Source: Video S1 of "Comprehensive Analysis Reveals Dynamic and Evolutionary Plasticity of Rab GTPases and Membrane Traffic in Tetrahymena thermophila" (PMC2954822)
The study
Rabs are small GTPases that control membrane traffic, each usually acting at particular compartments. The authors catalogue the Rabs of this single-celled ciliate, compare them with those of other organisms, examine when they are expressed, and tag most of them with GFP to find where each one is in living cells.

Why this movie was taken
It is part of the localisation survey. A living, immobilised cell expresses TtRabD17 fused to monomeric GFP (green) from a cadmium-inducible promoter; green reports where the fusion protein is. There is one channel and one panel. By the general protocol, cells are induced for about 2 h in S medium and held in a viscous polymer or gel for confocal imaging. Frames were collected at 1 per second, 100 frames, so about 100 s; playback is 5× real time. There is no printed clock or scale bar; Tetrahymena are about 50 × 20 µm. In general, these cells take in food at the oral apparatus near the anterior end, forming phagosomes, and expel residues at the cytoproct, at the posterior cell surface.

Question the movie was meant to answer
Where in the living cell is TtRabD17-GFP found, and do the labelled structures move or change over time?

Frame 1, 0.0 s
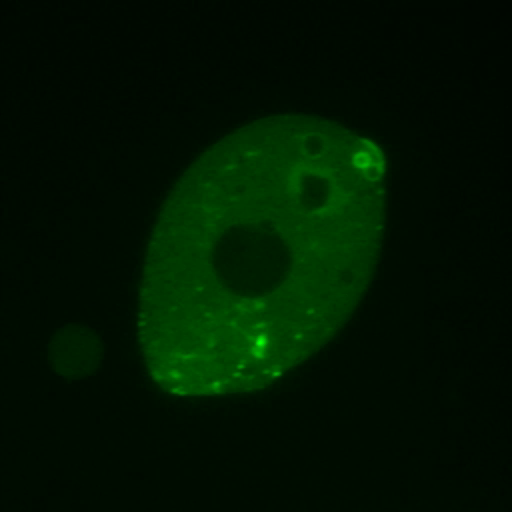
Tetrahymena is a single cell that runs several membrane routes at once. Food taken in at the anterior oral apparatus is enclosed in phagosomes, digested as these fuse with other vesicles, and its residues expelled at the posterior cytoproct, while a posterior contractile vacuole pumps out water. Rabs in their GTP-bound form sit on particular membranes and recruit the factors that move, tether and fuse them, so the fusion protein's position suggests where TtRabD17 may act.

At the start, TtRabD17-GFP occupies several kinds of membrane above a diffuse, probably cytosolic pool. The large round macronucleus excludes it. Small puncta, probably transport vesicles or endosomes, concentrate between the macronucleus and the broad, blunt end, many at the cortex, beside one bright cluster. At the opposite pole, the protein outlines small vacuoles packed beneath a bright surface rim. Just inward lie a weakly outlined vacuole and a larger, angular one with a diffuse halo.

Which pole is anterior isn't settled by this frame. The rimmed vacuoles could be phagosomes forming at the mouth or vacuoles gathering at the cytoproct; the halo could be vesicles or the contractile vacuole's tubular spongiome. Induced expression may also inflate the cytosolic pool. Movement, fusion or emptying should help distinguish these.

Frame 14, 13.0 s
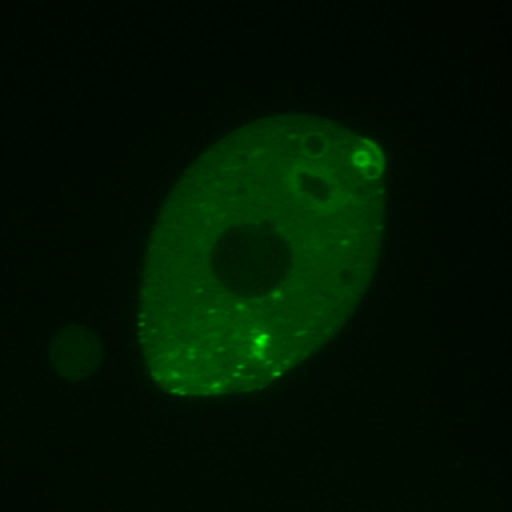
The contractile vacuole goes through a pumping cycle, which identifies the larger vacuole with the diffuse halo. It rounds up and stops growing by about 6 s, consistent with filling under tension. Small vacuoles become visible beside it by 9 s while it is still full, and at 10 s its lumen has vanished, probably because it opened to the outside through its pores, which aren't visible here. The small vacuoles remain, merge at about 12 s, and by 13 s form an irregular new lumen in its place. TtRabD17-GFP stays around the site throughout, so the halo is probably spongiome, though its presence doesn't show that the Rab drives pumping.

In Tetrahymena the contractile vacuole pores and cytoproct lie near the posterior end and the mouth near the anterior (PMC12151471), so the pole with the rimmed vacuoles is posterior. Their stability and position now favour the cytoproct over the mouth, and put the punctum-rich blunt end at the anterior. Many cytoplasmic puncta there change position within seconds, as mobile vesicles would, while several cortical puncta and the bright cluster stay put, suggesting anchorage.

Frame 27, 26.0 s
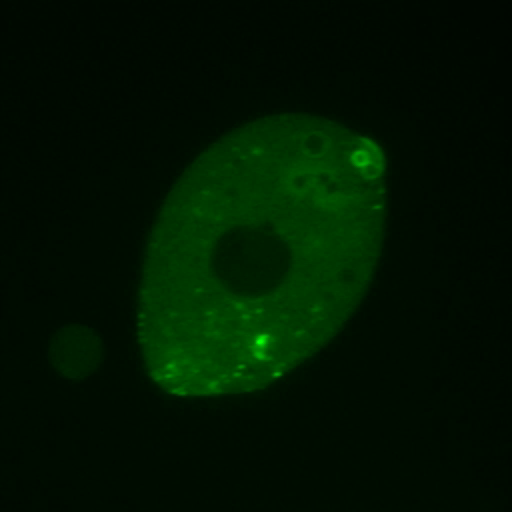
The contractile vacuole completes a second pumping cycle, 16 s after the first discharge. Its irregular lumen enlarges and becomes round between 13 and 22 s, then stops growing at the size it reached before the first discharge. At 25 s small side lumens have appeared while it is still full, and at 26 s it is gone. A growth pause with new lumens alongside suggests that inflow is diverted just before discharge, and loss within about 1 s fits rapid expulsion through a pore. The small lumens survive in the vacated site, so they are probably collecting compartments that will refill the bladder.

TtRabD17-GFP remains as a diffuse halo through filling and collapse, with no sharp bladder outline like those of the posterior vacuoles. This strengthens the view that it labels spongiome tubules more than the bladder membrane.

Toward the anterior, a bright punctum beside the macronucleus leaves its place at about 20 s and fades by about 24 s, probably a vesicle carried by a motor or cytoplasmic flow and leaving the focal plane. The bright cluster and the rimmed posterior vacuoles stay put, with no sign of expulsion.

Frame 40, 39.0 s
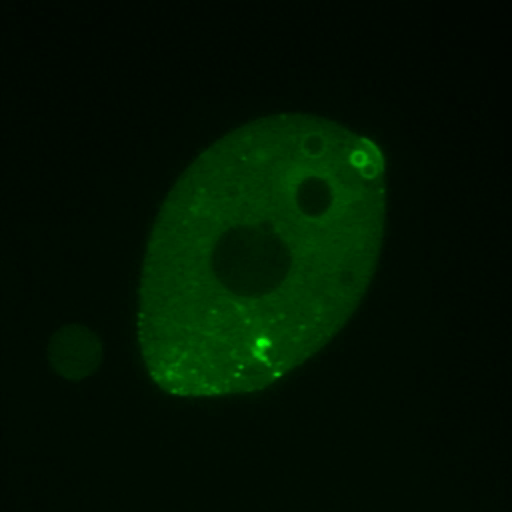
The contractile vacuole refills for a third cycle, and the merging suspected earlier is now visible. Separate small lumens, still distinct at 28 s, have joined into one lobed lumen by 30 s, which rounds up by about 35 s and is still full at 39 s. Coalescence takes about 2 s, then osmotic inflow probably stretches the bladder smooth. TtRabD17-GFP's halo, patchy around the collapsed parts, surrounds the bladder as it fills, as spongiome would. The neighbouring vacuole with the faint outline doesn't join in, so it is probably a separate compartment.

Toward the anterior, the bright cluster keeps its place but changes shape: its lobes become a compact body with a tail directed toward the cortex. A faint file of puncta links it intermittently to the region by the macronucleus. This may be membrane traffic along the oral deep fibre, but no mouth or forming phagosome is resolved. The cytoproct-like vacuoles persist without expulsion.

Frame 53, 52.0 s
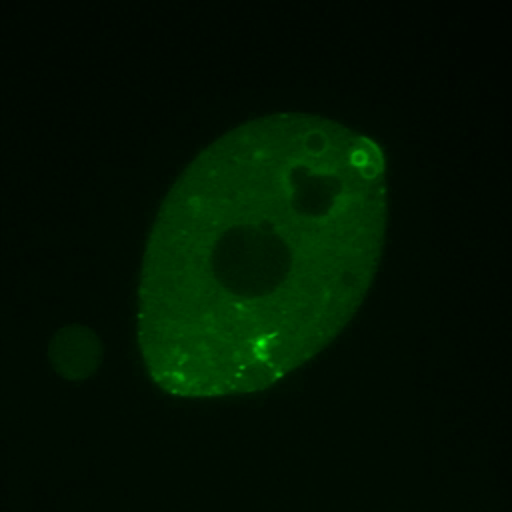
The contractile vacuole collects water beside its full bladder, then takes that water back without discharging. Side lumens appear within the TtRabD17-GFP halo at about 40 s and swell until 48 s while the bladder stays round at a constant size, so the bladder is probably sealed off from its collecting system. In Paramecium, the collecting canals likewise separate from the bladder before discharge. Here discharge doesn't follow. The bladder is still full at 49 s, and at 50 s the side lumens have opened directly into it, giving one lobed space that enlarges through 52 s with no collapse between. The seal is therefore reversible, probably because the pore didn't open and the separated membranes fused back. The halo stays around the site, strongest beside the lobes, as spongiome would.

Toward the anterior, the bright cluster sends out an arm that lengthens from 41 to about 44 s, when its tip begins to separate. At 46 s a thin track runs from it inward past the macronucleus; by 48 s a short spur remains, which lengthens again by 52 s. This probably reflects tubules or vesicles moving along a cytoskeletal fibre, though the direction of cargo isn't resolved. The cytoproct-like vacuoles show no expulsion.

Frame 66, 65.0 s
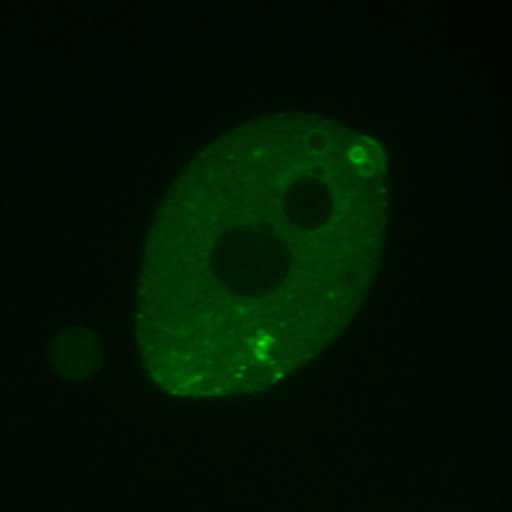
The contractile vacuole overfills. The lobed space left by the direct fusion keeps expanding, loses its lobes between about 58 and 61 s, and by 63 s is a smooth circle with twice the cross-section at which the bladder emptied in the first two cycles. If it is roughly spherical, it holds nearly three times as much water. Osmotic inflow and membrane tension probably smooth it, and the added side-lumen membrane may let it grow this large, so size alone doesn't trigger discharge. Growth then stops, and by 65 s a small lumen has appeared beside the still-full bladder, on its posterior side within the TtRabD17-GFP halo. This repeats the side lumens seen before each earlier discharge and supports a collecting system that closes off late in the cycle. The halo is now a thin band, as if its spongiome were spread around a larger bladder or partly absorbed into it.

Toward the anterior, the bright cluster shortens its arm to a stub by about 56 s and pushes out another projection at 61 to 62 s, so its extensions turn over while its core seems anchored. Short rods among the anterior puncta are probably tubular carriers or closely aligned vesicles. The cytoproct-like vacuoles still hold their contents.

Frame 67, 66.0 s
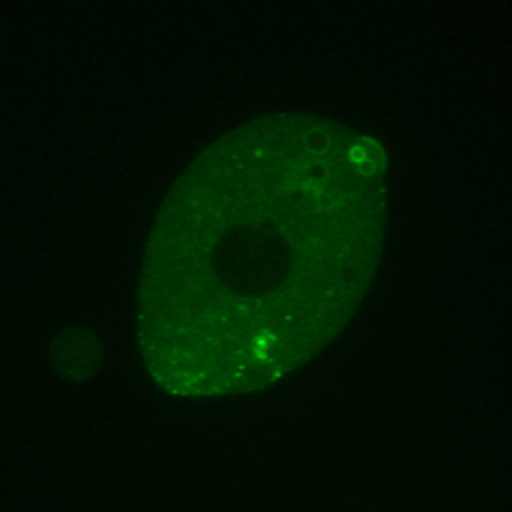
The contractile vacuole discharges its overfilled bladder, still full at 65 s and gone at 66 s. Expulsion thus takes no more than about 1 s although the bladder had twice its usual cross-section, after a 40 s cycle in which it never emptied. In another ciliate, Vorticella, the vacuole also contracts in about 0.8 to 1 s (PMC13731103). Such speed fits a pore opening to release water already under tension, although the pore isn't visible. The small posterior side lumen survives and looks slightly larger, which is good evidence that it was sealed off from the bladder when the bladder emptied. Two more small lumens now lie in the vacated area, probably collecting compartments starting the next fill.

TtRabD17-GFP closes in over the former lumen as a patchy mesh, brighter than the halo of the full bladder, probably spongiome drawn together as the bladder collapses, though folded bladder membrane could contribute.

The anterior cluster and the cytoproct-like vacuoles hold their places, so the collapse stays local.

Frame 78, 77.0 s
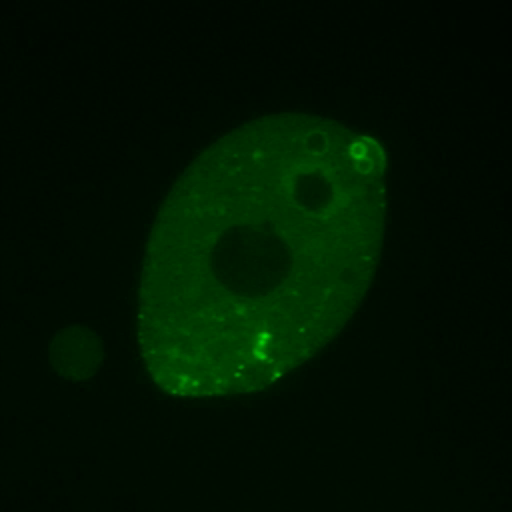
The contractile vacuole starts refilling by fusing its collecting compartments. The small lumens left by the discharge, including the posterior side lumen, are still largely separate at 68 s but have joined into one ragged lumen by 69 to 70 s. This lumen widens and loses most of its angles by 77 s, probably as osmotic inflow stretches the new bladder. The side lumen's water thus seems to have been held back for the next cycle. Joining about 3 to 4 s after discharge matches the earlier cycles, so the long, overfilled cycle hasn't visibly slowed reassembly.

TtRabD17-GFP opens from a patchy mesh into a broad, diffuse collar around the lumen, as spongiome displaced by filling would. The anterior cluster resolves into a short segmented column by 73 s, then compacts without leaving its place. The cytoproct-like vacuoles shift slightly beneath the surface rim while the macronucleus stays put, so they are probably moving within the cytoplasm rather than with the whole cell. Neither expels its contents.

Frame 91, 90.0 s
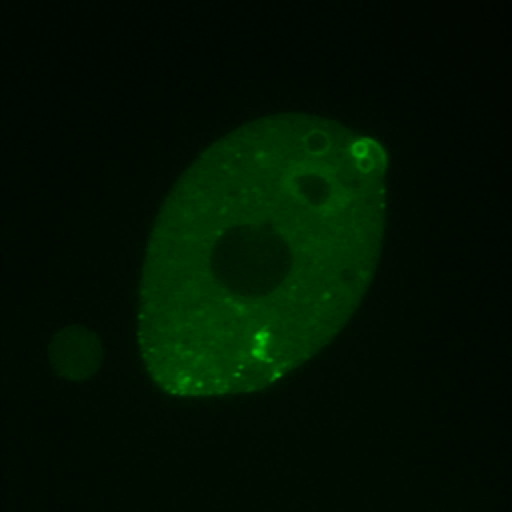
The contractile vacuole completes another cycle and shows how the next bladder begins. The bladder is smooth and round by 79 to 81 s and stops growing at little more than the size of the early cycles, so the overfilling wasn't repeated. Two small side lumens lie at its posterior edge at 84 s while it is still full, and at 85 s it has emptied, 19 s after the last discharge. The side lumens' positions are then joined by a slit-like channel, which by 88 s has opened into one irregular lumen that widens by 90 s. The collecting compartments thus seem to keep their water through discharge and fuse into the new bladder, probably inflated by osmotic inflow. The outcome depends on what happens while they are sealed: if the bladder empties they found the next one, whereas without discharge they had rejoined the full bladder. TtRabD17-GFP again forms a broad halo around the lumen, as spongiome would.

The anterior cluster stays anchored while nearby puncta shift, and the cytoproct-like vacuoles show no expulsion.

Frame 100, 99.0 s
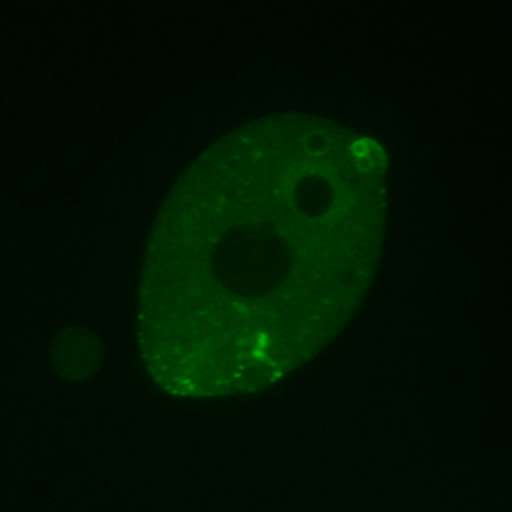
The contractile vacuole fills again and the recording ends before its next discharge. Its lumen is still angular at 94 s, oval by 96 s, and round and no longer growing at 98 to 99 s, about 14 s after it emptied. Osmotic inflow has probably stretched the slack bladder membrane taut. No side lumen is visible yet, as expected if collecting compartments close off late in the cycle. TtRabD17-GFP's halo thins only a little as the bladder expands, and still surrounds it as spongiome would.

Toward the anterior, the anchored cluster narrows, and its tail reaches toward a stable cortical punctum. Together with neighbouring puncta they frame a dim pocket at the cortex. This could be the oral cavity, but no phagosome forms to confirm it.

The rimmed posterior vacuoles have expelled nothing in 99 s, but the pair has shifted beneath the rim, by about 2 µm if the cell is 50 µm long: the brighter one now abuts the rim and the other lies farther inward. Their cytoproct identity rests on position beside the contractile vacuole, where a companion recording shows TtRabD20-marked phagosomes fusing. TtRabD17-GFP thus marks both cycling and stable compartments, but its localisation alone doesn't establish function at either.

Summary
Tetrahymena bails out water with a contractile vacuole while sorting membrane among endosomes, food vacuoles and the cell surface. The contractile vacuole repeatedly filled, rounded up and emptied within about 1 s, at 10, 26, 66 and 85 s, so the intervals were 16, 40 and 19 s. Before each discharge the bladder stopped growing and small collecting compartments appeared beside it. They outlasted its emptying, then fused within about 4 s into a ragged new lumen, which osmotic inflow probably stretched smooth. In the long cycle the compartments swelled from 40 to 48 s but no discharge followed. At 50 s they opened directly into the full bladder, which grew to twice its usual cross-section before emptying. TtRabD17-GFP formed a halo around this site, condensed and patchy after collapse and thinnest around the overfilled bladder, as spongiome would.

Elsewhere, anterior puncta shifted within seconds, while a bright cluster near the presumed oral region kept its place but extended an arm (41–44 s), shortened it to a stub by about 56 s and extended another at 61–62 s. Rimmed posterior vacuoles, probably at the cytoproct, persisted without visible expulsion. The anterior–posterior assignment rests on the contractile vacuole, since no mouth was resolved.

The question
The movie answers this partly. TtRabD17-GFP is found in the cytosol, on mostly anterior puncta, in an anchored cluster, on a posterior surface rim with adjoining vacuoles, and around the contractile vacuole (all at 0 s). The macronucleus excludes it. The movement is clear: the halo reorganises with pumping (26, 65–66, 77 s), many puncta move, and the cluster remodels in place (0, 65, 77, 99 s). Compartment identities are less certain. The contractile vacuole is secure from its cycling, but spongiome, cytoproct and oral-region labels are inferred from position and shape. Companion recordings help: TtRabD20-marked phagosomes fuse with the cytoproct at a similar posterior site beside a contractile vacuole, and TtRab11B brightly marks an oral apparatus near the anterior, much where this cluster lies. Induced expression may add cytosolic signal, and localisation doesn't show what the Rab does.

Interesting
1. The collecting compartments appear to be sealed from the bladder before discharge, and the seal can be undone without discharge (48–50 s). Reaching the usual full size therefore isn't enough to open the pore. I'm confident that no emptying occurred then, but one optical plane could hide connections. Fast volume imaging with a bladder-membrane marker would test the seal, and TtRabD17 loss or a dominant-negative form would test whether the Rab matters.

2. Cortical puncta stand close together along one anterior flank, holding fixed positions for tens of seconds. Some last the whole movie, but one bright punctum vanishes within about 1 s at 40 s, and elsewhere new fixed sites appear. They may mark docking or endocytic sites, such as parasomal sacs, set by the ciliary rows, that release or take up membrane. Confidence is good for fixed sites with turnover and low for identity. Co-imaging with centrin, clathrin and FM dye would help.

3. The posterior vacuoles shift relative to the surface rim, mostly after 52 s: by 99 s the brighter one abuts it, while the other lies farther inward than at 0 s. The macronucleus doesn't move, so cell drift isn't the cause. In the TtRabD20 recording, a phagosome that fuses collapses abruptly, and a later fusion leaves a labelled arc at the surface. The rim here could be such membrane from an earlier egestion, with these vacuoles waiting their turn; confidence is low. Ink-fed cells imaged longer would show whether contents leave there.

